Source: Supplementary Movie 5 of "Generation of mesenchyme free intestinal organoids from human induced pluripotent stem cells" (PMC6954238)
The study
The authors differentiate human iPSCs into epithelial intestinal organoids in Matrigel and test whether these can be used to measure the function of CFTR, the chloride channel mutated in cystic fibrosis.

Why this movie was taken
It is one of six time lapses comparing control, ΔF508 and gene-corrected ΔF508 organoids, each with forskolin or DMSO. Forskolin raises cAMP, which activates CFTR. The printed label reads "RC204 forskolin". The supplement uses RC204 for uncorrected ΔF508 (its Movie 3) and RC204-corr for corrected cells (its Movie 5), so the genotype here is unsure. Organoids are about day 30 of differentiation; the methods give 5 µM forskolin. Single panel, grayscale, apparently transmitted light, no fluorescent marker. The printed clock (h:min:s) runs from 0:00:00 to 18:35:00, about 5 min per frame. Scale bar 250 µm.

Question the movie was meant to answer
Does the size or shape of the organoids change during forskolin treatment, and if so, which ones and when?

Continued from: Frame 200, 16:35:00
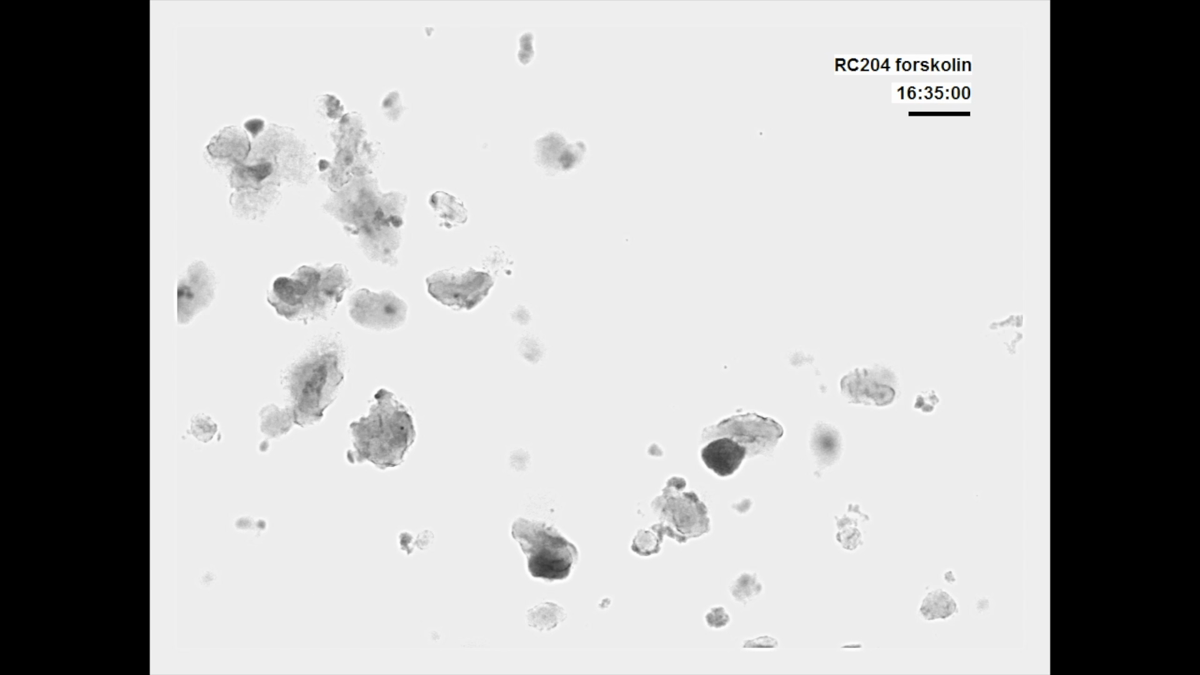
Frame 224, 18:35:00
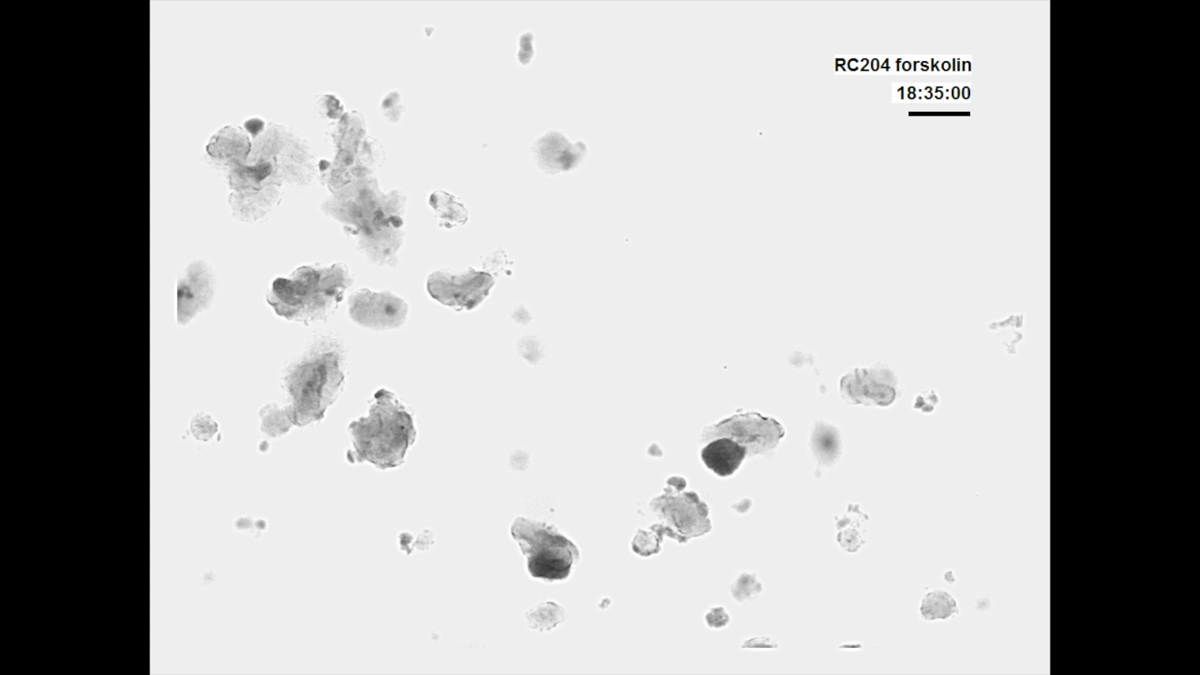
The organoids finish the recording larger than they began, after a slow rise that shows no clear plateau in most of them. Over these last two hours the oval organoid gains another 5% or so and the lobed organoid, the sac-bearing pairs and the budded pale one at the top centre 2–4%. Against clock zero, the oval organoid covers about 39% more area, its smooth neighbour and the far-right one 27–30%, and the lobed organoid and the pairs about 23–24%. The dense mass beside the right-hand sac and small debris are unchanged or slightly smaller.

Several walls also round up. The crescent-shaped oval organoid's pointed left end becomes blunt, so that taper was reversible, while its upper wall stays dished. The rounded lobe in the upper-left cluster becomes a smoother ring, and a small organoid at the lower right looks a little rounder. The elongated organoid ends broader, from about 177 to 215 µm, with a diffuse margin that makes its size less certain.

An increase this slow and this even fits poor ΔF508 CFTR function plus epithelial growth, but weak secretion or leaky lumens in corrected cells could look alike. Only an untreated comparison could show whether forskolin caused any of it.

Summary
In intestinal epithelium generally, forskolin raises cAMP, PKA opens apical CFTR, and chloride draws sodium and water into the sealed lumen. Here no organoid inflated quickly: through 0:45 most areas stayed within about 1% of their start. From roughly two to three hours the thin-walled organoids enlarged slowly and almost steadily, at about 1–2% of starting area per hour, to the end. The oval organoid gained about 39% in area (226 to 291 µm wide), its smooth neighbour about 27%, the far-right bean-shaped one 30%, and the lobed one 24% (long axis about 310 to 347 µm). The pairs with pale sacs gained about 23%. The large budded and folded organoids gained only 7–8%, and the dense mass of the right-hand pair and small debris gained nothing.

The oval organoid's upper wall was already dished by 0:40 and stayed so while it widened. The small ring-shaped cyst kept its lumen throughout and grew by about a quarter.

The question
Largely answered for size and shape; not for cause. Thin-walled organoids enlarge, slowly and from about 3:05 onward, while dense ones hold their size. There is no rapid swelling.

The companion movies limit what forskolin can be credited with. In the movie printed "RC-204 DMSO", most of the larger spheroids also gain roughly 20–35% in area over the same time, though they are rounder and denser than those here. In the movie printed "RC204-corr forskolin", one fluid-filled cyst gains about 36% by 7:30 and 84% by the end. A second first shrinks by about 23%, then refills to about 66% above its start. The slow gain here is thus much like the same-label DMSO movie and well below the corrected cysts, so it is not evidence of a forskolin response; epithelial growth is a sufficient explanation.

On genotype, the printed labels and captions of the two RC204 pairs are consistently exchanged, and the movie labelled corrected swells strongly. This makes uncorrected ΔF508 the likelier identity here. Other ΔF508 iPSC-derived organoids likewise lack forskolin swelling that corrected ones show [PMC8699884]. A labelling error cannot be excluded, the wells differ in starting morphology, and area in one plane is not volume.

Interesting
First, the pale sac of the right-hand pair grows by nearly half in visible area while the opaque mass joined to it shrinks by about 3%. Lumen structure or cell state may limit enlargement even within one pair. I am fairly sure of the difference, but not of its cause. Confocal imaging of ZO-1, actin and CFTR, with a luminal dye, would test it.

Second, the oval organoid widens by more than a quarter while its upper wall stays dished. Pressure-driven inflation should round a wall, so growth, contraction or anisotropic gel resistance may dominate. I am moderately sure. Three-dimensional volume imaging with a CFTR inhibitor, myosin inhibition and EdU labelling would separate these.

Third, a loose cluster at the lower right has a more compact, ring-like part by 18:35, and the upper bud of the folded organoid looks more sharply set off by 14:15, with a pale gap beneath it later. Cells may be reorganising into a cyst and narrowing a bud neck, but focus could contribute, so I hold this tentatively. Membrane-labelled z-stacks with apical markers would show whether a lumen forms and whether the neck constricts.

